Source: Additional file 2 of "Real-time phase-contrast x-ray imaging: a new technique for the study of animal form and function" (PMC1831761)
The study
The authors use synchrotron x-rays to film the internal anatomy of small, opaque, living insects, and test how to balance image quality against radiation harm to the animal.

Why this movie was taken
It is an example of using a contrast agent to follow food inside a living animal. A butterfly (Pieris rapae, about 50 mg), held by a clamp on its wings, feeds on sugar water mixed with an iodine compound (Isovue). Single greyscale panel: a lateral projection through the thorax, so structures at all depths overlap. Anterior is toward the upper right, posterior toward the lower left. The x-ray energy (33.2 keV) is just above the iodine K-edge, so iodine-labelled food should appear dark; soft-tissue contrast is lower at this energy. The light structure along the diagonal from upper right to lower left is a tracheal tube; the esophagus runs along the same diagonal axis. View 1.3 × 1.0 mm. No clock or scale bar is printed; the frame interval of this file is not stated.

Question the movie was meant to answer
Can labelled food be seen inside the thorax during feeding, and if so, where, in what shape, and how does it move?

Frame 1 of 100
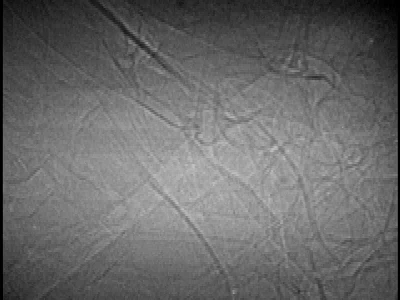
The butterfly's foregut here is a delivery line. A muscular sucking pump in the head draws sugar water up the proboscis and pushes it into the esophagus, a slender, cuticle-lined tube that runs back through the thorax to the crop and midgut in the abdomen. In insects generally, the esophagus wall has its own muscles and can collapse when empty, so food may pass as a continuous stream driven by the pump or as separate boluses, perhaps helped along by peristalsis. Iodine in the meal absorbs strongly at this energy, so the experiment can tell these modes apart by the shape and movement of a dark shadow along the anterior-posterior diagonal.

At the moment the thoracic esophagus holds no detectable meal. The air-filled trachea shows as a pale band with fine edges toward the posterior, and no dark column or plug lies along it. The esophagus is therefore probably collapsed or between swallows, though a thin film of food could escape detection. The sharp dark lines crossing the gut axis are probably edges and folds of thoracic cuticle, not food, because they run in the wrong direction. Flight muscle probably fills much of the surrounding space, crossed by finer tracheae. A single frame cannot show whether the animal is pumping.

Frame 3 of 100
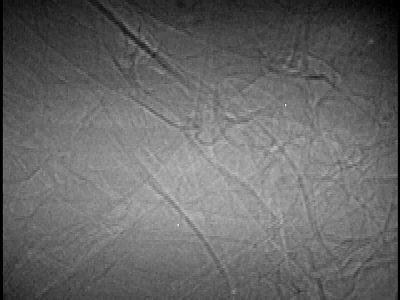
The thoracic esophagus still carries no detectable iodine-labelled meal. No dark plug or column enters from the head end or lies along the pale trachea, so no visible bolus crosses this stretch in these frames. The esophagus therefore still looks collapsed or nearly empty. Because the frame interval is unknown, this could be a brief gap between swallows or a time when the animal is not drinking.

The soft interior begins to move inside a still exoskeleton. By frame 3 the pale tracheal margin toward the abdomen has slid about 5 µm toward the gut axis, while the cuticular lines, clamped at the wings, hold their places. With no meal in the esophagus, a passing bolus is not pushing it; a muscle contraction, a change in blood pressure or a ventilatory movement could. The broad change in background brightness follows the beam rather than any organ, so it should not be read as food arriving.

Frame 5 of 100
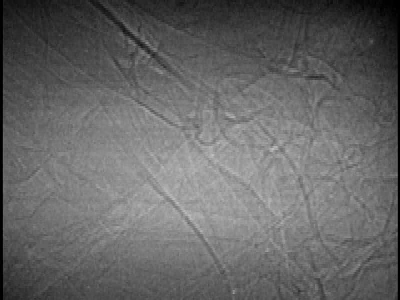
The thoracic esophagus still holds no visible iodine meal: no dark plug or column enters from the head end or travels along the gut axis. With no passing bolus, this stretch of foregut is probably still collapsed or nearly empty, although a film of food too thin to absorb much x-ray could be missed.

The movement that began in the soft interior reaches its extreme. The tracheal margin is pulled furthest toward the gut axis at frame 4, about 13 µm from where it started, and begins to swing back at frame 5, while the cuticle stays put. It looks fainter and less continuous as it moves, and fine lines running parallel to it on the side away from the gut shift too, so several long structures are displaced together rather than the trachea alone. This quick, shared pull makes a brief contraction or pressure pulse in the thorax more likely than random shifting, but its source lies out of view. Without a moving dark shadow, it cannot be attributed to swallowing or peristalsis.

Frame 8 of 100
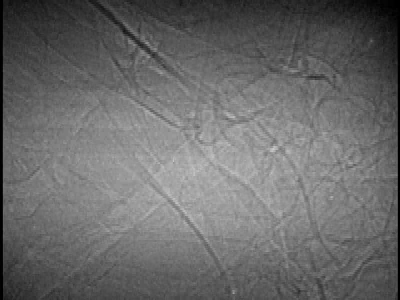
The thoracic esophagus still passes no visible meal. No iodine-dark plug or column enters from the head end or moves along the gut axis, so this stretch of foregut probably remains collapsed or holds too little fluid to detect. Whether the sucking pump is idle or simply between deliveries cannot be told from here.

The trachea recoils from its earlier pull. Its margin toward the abdomen swings back away from the gut axis by roughly 15 µm over these frames and passes its starting position, becoming sharper and more continuous as it does, while the strong cuticular lines crossing it stay in place. Air against tissue gives strong phase contrast, so the sharper edge needs no change in the tube's width. A slower return after a quick pull would suit elastic recoil after a muscle twitch or a pulse of blood pressure. There is no clear collapse and refilling of the trachea, so this is not evidence of active tracheal breathing, nor, without a dark shadow, of swallowing.

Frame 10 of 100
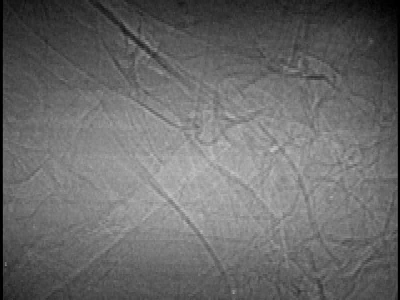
The thoracic esophagus remains without a detectable meal: no iodine-dark plug or column appears along the gut axis, either near the head end or beside the trachea toward the abdomen. The wait has now lasted through every frame examined so far, which argues against an uninterrupted, thick stream of food and leaves either a pause in drinking or widely spaced swallows.

The trachea overshoots in its recoil. Its margin continues away from the gut axis and now lies about 13 µm beyond its frame 1 position, while the width of the pale band changes little, so the tube is displaced rather than compressed or collapsed. The displacement follows the long axis through much of the thorax and the cuticle does not share it. A pull, recoil and overshoot in the same structures fit one mechanical twitch of the thoracic contents better than scattered small movements, and with no food present they are not a peristaltic wave carrying a meal. Muscle, blood pressure or ventilation could each have started it.

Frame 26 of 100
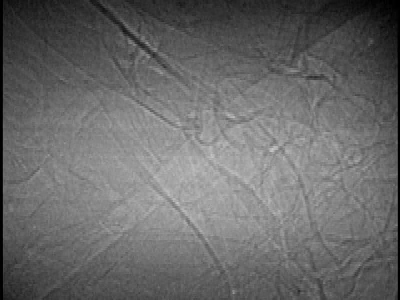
The esophagus is probably receiving its first visible iodine-labelled meal. After the long empty period, a straight-edged dark shadow appears along the gut axis at the head end from about frame 21 or 22, where there was none before. It is oriented like the esophagus, unlike the cuticular folds that cross it, and it deepens and lengthens slightly toward the abdomen through frame 26 while the nearby cuticle stays put. This fits fluid pushed back by the sucking pump, opening a collapsed tube and absorbing x-rays within it. A newly stretched or tilted wall could also draw such an edge, so what it does next will decide.

Toward the abdomen, the trachea still runs pale with no dark column beside it, so any food has not visibly crossed the thorax, and bolus or continuous stream cannot yet be told apart. The trachea finishes settling from its overshoot by about frame 17 and then stays almost still, so the food's arrival is not accompanied by another such twitch.

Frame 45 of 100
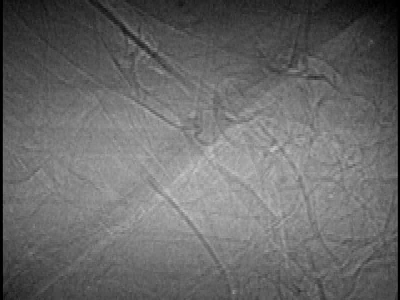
The esophagus is now carrying iodine-labelled food back through the thorax, which confirms the earlier reading of food arriving at the head end. The shadow there deepens and its leading end advances past the mid-thoracic folds at roughly 40 µm per frame, while the cuticle stays in place. The meal is probably opening a collapsed tube as it goes, pushed by the sucking pump, and no rear end has entered, so it is either a long bolus or the start of a continuous column.

Food also appears at the other end. From about frame 29, well before this front arrives, a second iodine shadow enters the esophagus from the abdominal side and creeps headward for about 0.2 mm; at frame 40 nearly 0.4 mm of empty tube still separates the two, and by frame 45 they have almost met. This is probably earlier food flowing back a short way from the foregut or crop as the posterior tube opens, although a film too thin to detect could have run ahead of the main front.

The trachea twitches again at frame 44, when its margin jumps about 15 µm toward the gut within one frame. Since the same movement occurred with the esophagus empty, food is not needed to cause it.

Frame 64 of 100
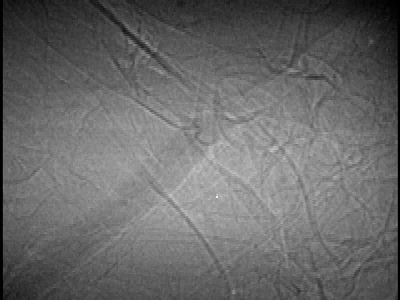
The esophagus is delivering food as a discrete bolus. The two iodine shadows join by about frame 47, so labelled food fills the tube through the whole thorax in view, and almost at once the rear end enters. From about frame 48 the dark, straight-edged shadow withdraws from the head end and by frame 64 has reached about the mid-thoracic folds, while the posterior stretch stays dark. The shadow is unbroken between front and rear, so both belong to one bolus, about 1.1 mm long and 0.12 mm wide.

The clearing matters for mechanism. A pump pushing alone would tend to leave fluid standing in the tube, so the esophagus wall probably closes behind the bolus, by muscular squeezing or elastic collapse. The rear follows at nearly the same speed as the front, about 40 µm per frame, so closure travels backward steadily with the food. That would suit peristalsis, but a passive tube emptying in sequence could look the same, and no separate constriction is visible.

The trachea stays open beside the food. Its margin swings outward past its rest position by about frame 51 and then settles, repeating the recoil seen before the meal, so its displacement here is not due to the swelling gut alone.

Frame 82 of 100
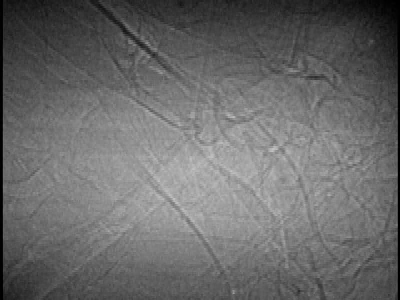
The esophagus finishes emptying this bolus toward the abdomen. The rear of the iodine shadow moves from the mid-thoracic folds to the posterior thorax at about the same steady pace as before, with no new food entering at the head end, and only a remnant is left at the posterior edge of view by frame 82. The posterior stretch stays fully dark until the rear reaches it, so the food moves on rather than simply fading in place. It has presumably passed to the crop or midgut, both out of view.

The bolus leaves with a tapering tail about 0.1 to 0.25 mm long rather than a sharp plug, so the tube probably narrows progressively as its last fluid drains. Wall muscle squeezing from the head end backward, or elastic collapse, would both do this. A residual film could remain undetected.

The trachea makes another quick jump toward the gut at about frames 66–67, fades and blurs briefly, swings outward by about frame 74 and settles. The posterior margin is most distinct where it borders iodine and dims as food leaves, so the food boundary sets much of its contrast, while the twitch sets its position. The pale band returns to its usual width, with no sign of lasting collapse.

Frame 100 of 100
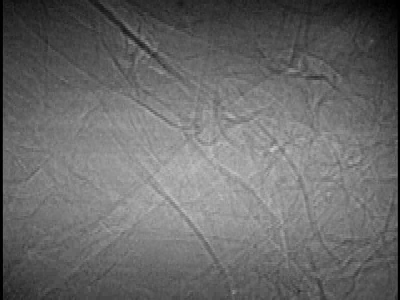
The esophagus returns to its empty state. The last iodine shadow at the posterior edge of view clears by about frame 88; after that none remains beside the trachea and none enters from the head end. No food flows back from the abdominal side in these frames, so the tube stays closed behind the bolus, or the crop or midgut holds what it received. A thin film left on the wall would escape detection.

The emptied thorax is almost still. The cuticle is steady, the trachea is open, and its margin drifts by only a few micrometres, with no further twitch. The twitches seen before and during the meal therefore come irregularly, and since the first occurred with the esophagus empty, they probably reflect muscle, blood pressure or ventilation more than swallowing.

Across the movie, swallowed food crosses the thorax from head to abdomen as one long, straight-sided bolus, with an empty tube before and after, and meets a little food that had entered from the abdominal side. The sucking pump probably drives it, with wall closure clearing the tail, but the movie does not show whether that closure is peristaltic or elastic.

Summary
The butterfly swallows its meal as one long parcel. Frame numbers are the only times available. The thoracic esophagus starts without detectable food. A faint iodine shadow appears at its head end at about frames 21–22. Its front then travels back at roughly 40 µm per frame, reaching the mid-thorax at about frames 38–40. Meanwhile, from about frame 29, a second shadow enters from the abdominal side and creeps headward about 0.2 mm; the two join at about frames 44–47. The rear leaves the head end from about frame 48, reaches the mid-thoracic folds near frame 64 and the posterior edge of view near frame 82, at nearly the front's speed. The last trace clears by about frame 88, and the tube is empty at frame 100.

The head's sucking pump probably pushes the fluid back, opening a compliant tube. In monarch butterflies, x-ray films show the pump's plunger rising as liquid enters, then descending to push liquid to the gut (PMC11597405). The wall then closes behind the food by muscle contraction or elastic recoil. The food presumably enters the crop or midgut, out of view. The trachea stays open throughout.

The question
Yes, labelled food can be seen inside the thorax. It lies in the esophagus, along the head-to-abdomen axis and beside the trachea, as a nearly straight-sided bolus about 1.1 mm long and 0.12 mm wide with a tapering tail. The swallowed bolus moves from head to abdomen without turning back, though a little food advances the other way at the posterior end before it arrives. Frame 26 shows the bolus's arrival, frame 45 its near meeting with the posterior food, frame 64 its rear in the mid-thorax, and frame 82 its near disappearance; frames 1–10 and 100 show the empty state.

The movie answers clearly where the food is, its shape and its direction. It answers how the food moves only partly: speed per second cannot be given without a frame interval, one bolus shows no swallowing rhythm, and pump pressure, peristalsis and elastic closure remain unseparated. The same group later described bolus-like transport and gut peristaltic waves as readily apparent in this study (PMC2672055), without saying in which animal.

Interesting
1. Food enters the posterior esophagus before the swallowed front gets there: at frame 40 nearly 0.4 mm of empty tube lies between. It is probably a short backflow of an earlier swallow. The crop is a likelier source than the midgut, since in the moth Manduca the crop grows from the foregut (PMC4900654) and, in its larvae, a valve impedes return from the midgut (PMC10291339). The early appearance is well supported; its source is a guess, and an undetected thin film running ahead is possible. Film the crop and thorax together.

2. One bolus may be one emptying of the pump. Food fills any one level for about 27 frames without obvious pulsing, and a round bolus of this size would hold roughly 12 nl. Many strokes merging into one swallow is the alternative. Confidence is low; film the head pump and thorax together at a known frame rate.

3. The trachea and neighbouring long structures twitch three times, starting at about frames 2, 44 and 66. Each time the tracheal margin is pulled about 15 µm toward the gut, overshoots outward and settles within 15–20 frames, while the cuticle stays still. The first occurs with the esophagus empty, so food is not required, although the later two fall during the swallow. Muscle, heartbeat or ventilation could cause them; recording abdominal movement and heartbeat alongside would tell. The movement is well supported and its cause is unknown.

